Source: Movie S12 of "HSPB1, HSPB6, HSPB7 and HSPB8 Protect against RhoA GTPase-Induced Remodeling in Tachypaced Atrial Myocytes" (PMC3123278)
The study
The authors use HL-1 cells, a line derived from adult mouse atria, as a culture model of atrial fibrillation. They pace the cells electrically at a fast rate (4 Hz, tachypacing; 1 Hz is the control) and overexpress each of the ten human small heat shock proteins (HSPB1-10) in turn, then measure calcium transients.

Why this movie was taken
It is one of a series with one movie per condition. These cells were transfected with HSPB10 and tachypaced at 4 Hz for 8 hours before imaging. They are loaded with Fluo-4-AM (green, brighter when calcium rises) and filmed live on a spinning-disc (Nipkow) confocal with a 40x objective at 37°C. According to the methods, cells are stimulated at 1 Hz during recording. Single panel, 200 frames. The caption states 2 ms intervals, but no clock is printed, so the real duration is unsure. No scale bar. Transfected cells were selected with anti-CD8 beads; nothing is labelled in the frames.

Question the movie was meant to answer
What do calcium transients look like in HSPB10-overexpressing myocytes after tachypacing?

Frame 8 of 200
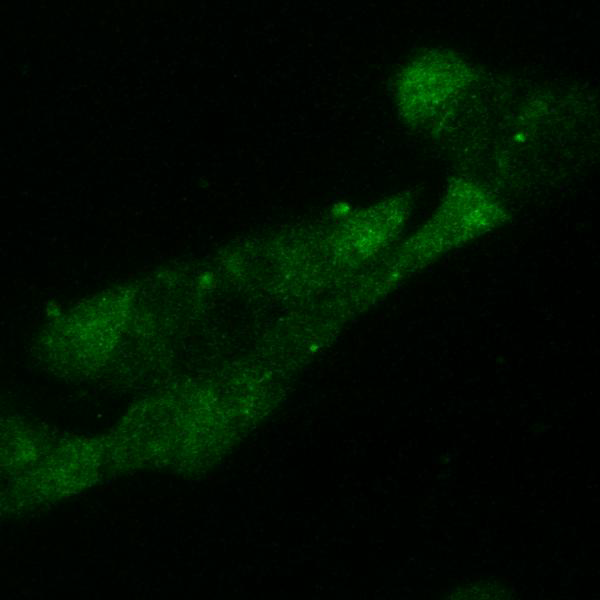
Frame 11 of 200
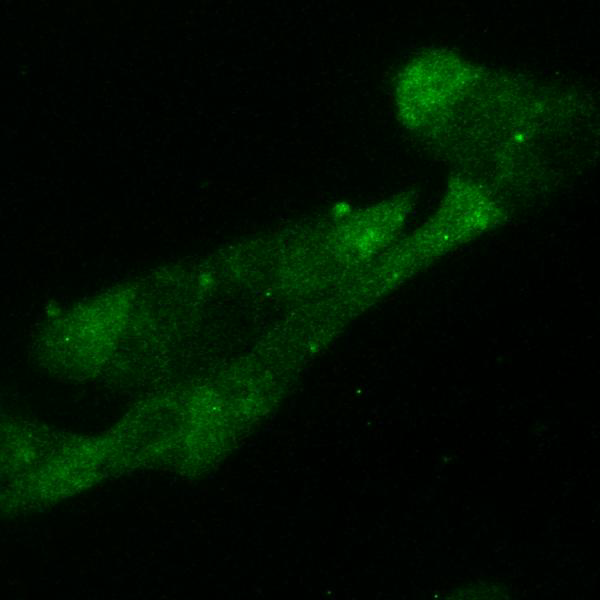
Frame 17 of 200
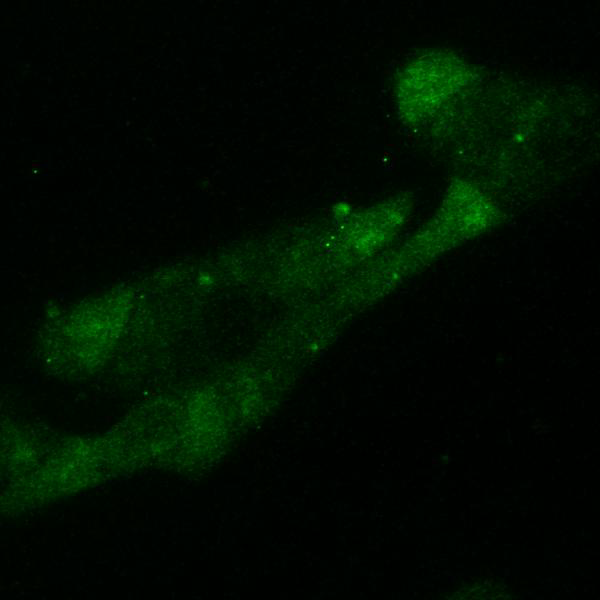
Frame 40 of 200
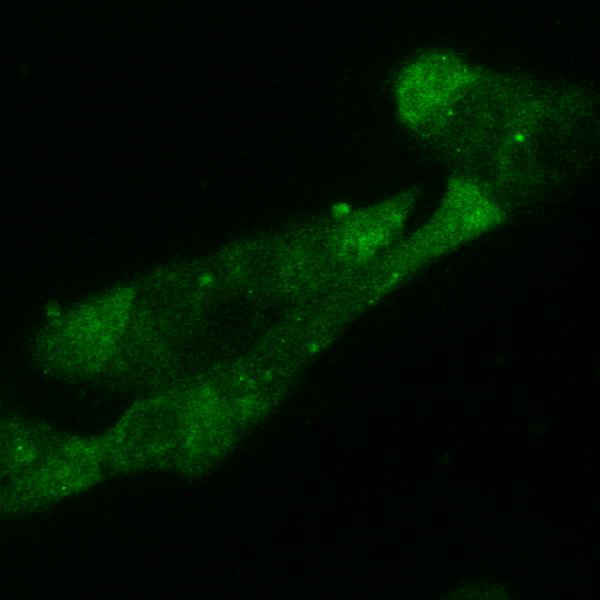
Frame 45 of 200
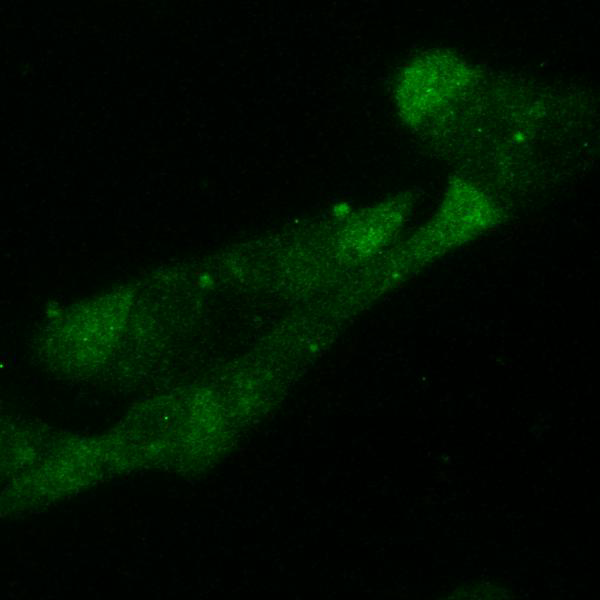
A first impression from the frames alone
One pair of cells releases calcium about a frame late on every beat. Seen: in all seven beats the tapered cells, shaft and lower cells have already brightened at the onset frame (8, 68, 158, 188) while the rounded and flat cells are still near rest; they catch up about one frame later. Inference: at about 33 ms per frame this is a long delay for cells that appear to touch. If the stimulus is a field that excites every cell directly, the pair may not be captured directly and may instead be driven by its neighbour through a weak junction. It could also be less excitable, or have slow coupling between L-type entry and release. A repeatable step delay at one contact would be a small-scale version of the conduction slowing that supports fibrillation. Caution: the pair lies at one edge of the image, so row-by-row camera readout could add an apparent lag, although that should be graded across rows rather than a step between adjacent cells.

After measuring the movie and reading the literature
Two heart cells start late on every beat
In one small strand of paced mouse atrial cells, two touching cells begin their calcium rise about one video frame (very roughly 30-45 thousandths of a second, if pacing was 1 Hz) after the cells beside them on all seven beats, for a reason the movie cannot settle.

What cannot be said comes first: no voltage, uncoupler or wider view exists, so the cause of this delay is untested, and it is one pair of cells over seven beats.

The cells beat every 30 frames, so at the stated 1 Hz a frame lasts about 33 ms, not 2 ms. A four-frame brightness flicker runs through every region in phase.

The late pair is real. With the flicker removed, the rounded cell and all three parts of the flat cell are late on seven of seven beats, by 1.07-1.5 frames at half rise, while the wide end of the tapered cell, which appears to touch the flat cell, is 0.12 late. Three flicker corrections agree. A ratio test needing no correction shows the delay in 7/7 beats for the rounded cell, flat left and flat bottom and 6/7 for flat right, against 0-4 of 7 in prompt regions. The change occurs over about 35 image rows, too few for camera readout. Its size is less sure: circular regions gave 0.42-0.62 frame between wide end and flat cell, and a fit without flicker removal shrinks all lags to 0.23-0.46.

There is an order within the pair: flat right, flat left, rounded. An earlier claim of beat-to-beat jitter is withdrawn, because a single long beat, the seventh, produced it; without that beat the pair is no more variable than prompt cells.

The likeliest cause, at about 45%, is that the flat cell is triggered by a neighbour and not by the field. The weak junction with the tapered cell that the first reader proposed is not supported: the flat cell starts earlier on its right, so the driver may lie outside the picture. Poor excitability with long latency is nearly as likely, since a detached two-cell island in the 1 Hz control is also half a frame late. Slow calcium release explains one of three parts of the flat cell equally well.

Smaller repeatable lags appear in four of five other movies, including the 1 Hz control, so nothing here concerns HSPB10 or tachypacing.

The source paper measures only transient size. Activation times mapped cell by cell in HL-1 cultures (PMC3596315) and uneven excitability (PMC3938655) are published. What remains is one clean example of a delay between adjacent cells, modest in interest.

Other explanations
(1) Poorly excitable cells stimulated directly with long latency (about 30%). For: HL-1 cells are functionally mixed (PMC3938655); in S1 a detached two-cell island is 0.5 frame late and an isolated-looking cell 0.35. Against: needs long latency, does not by itself give the sequence.
(2) Slow calcium release or dye response after simultaneous excitation (about 20%). For: smoothing alone fits flat bottom as well as delay (sse 0.1109 vs 0.1122), and a mixed model lowers its delay to 0.5 and that of flat left to 0.8. Against: pure delay fits flat left (0.108 vs 0.178), flat right (0.051 vs 0.066) and rounded (0.019 vs 0.034) better; foot flat for about one frame.
(3) Make-versus-break excitation at the two edges of a 20-ms pulse (about 3%): predicts at most 0.6 frame; some estimates fall that low.
(4) Row readout, flicker or display artefact (about 2%): against are the 35-row step, the flicker-free ratio test (7/7, 7/7, 7/7, 6/7) and recovery of synthetic lags.

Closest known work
Nearest: PMC3596315 (opened): HL-1, fluo-4, 25 frames/s, field stimulation; activation time mapped for each myocyte, half-rise delays, 3.2 mm/s falling to 1.7 mm/s with LDL and less Cx40. Same: cells, dye, per-cell delay. Differs: millimetre-scale spread in cultures; its figures were not viewed, so single-contact steps may be visible there.
PMC3938655 (opened): HL-1 is heterogeneous; one clone cannot be stimulated and conducts at 4 mm/s versus 29-41 mm/s; uncoupling gives longer intercellular delays. Differs: separate clones, electrode arrays.
PMC4201087 (opened): review; local delays above 2 ms at tissue expansions. Differs: tissue structures and voltage, not one cell contact in calcium.
PMC12259345, PMC6561587 (openings only): models of reduced coupling and cell variability.
Left as new: one example of a repeatable step delay between adjacent HL-1 cells in sparse culture.

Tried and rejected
Beat-to-beat jitter and shared jitter as evidence for a marginal link: rejected, one beat drives both; high split-half agreement did not test this, since the halves share flicker correction and reference. Comparing jitter with only the thin left cell was too selective: upper middle reaches sd 0.22. Also against shared jitter: flat bottom-rounded r=0.15. Progressive lengthening (Spearman -0.06 to 0.58). Row skew (13, 18), flicker (3, 39), noise (26). HSPB10 or tachypacing specificity (35). First block maps unreliable at dim edges (13). Searches: 15-17, 21, 22, 28, 29, 33.

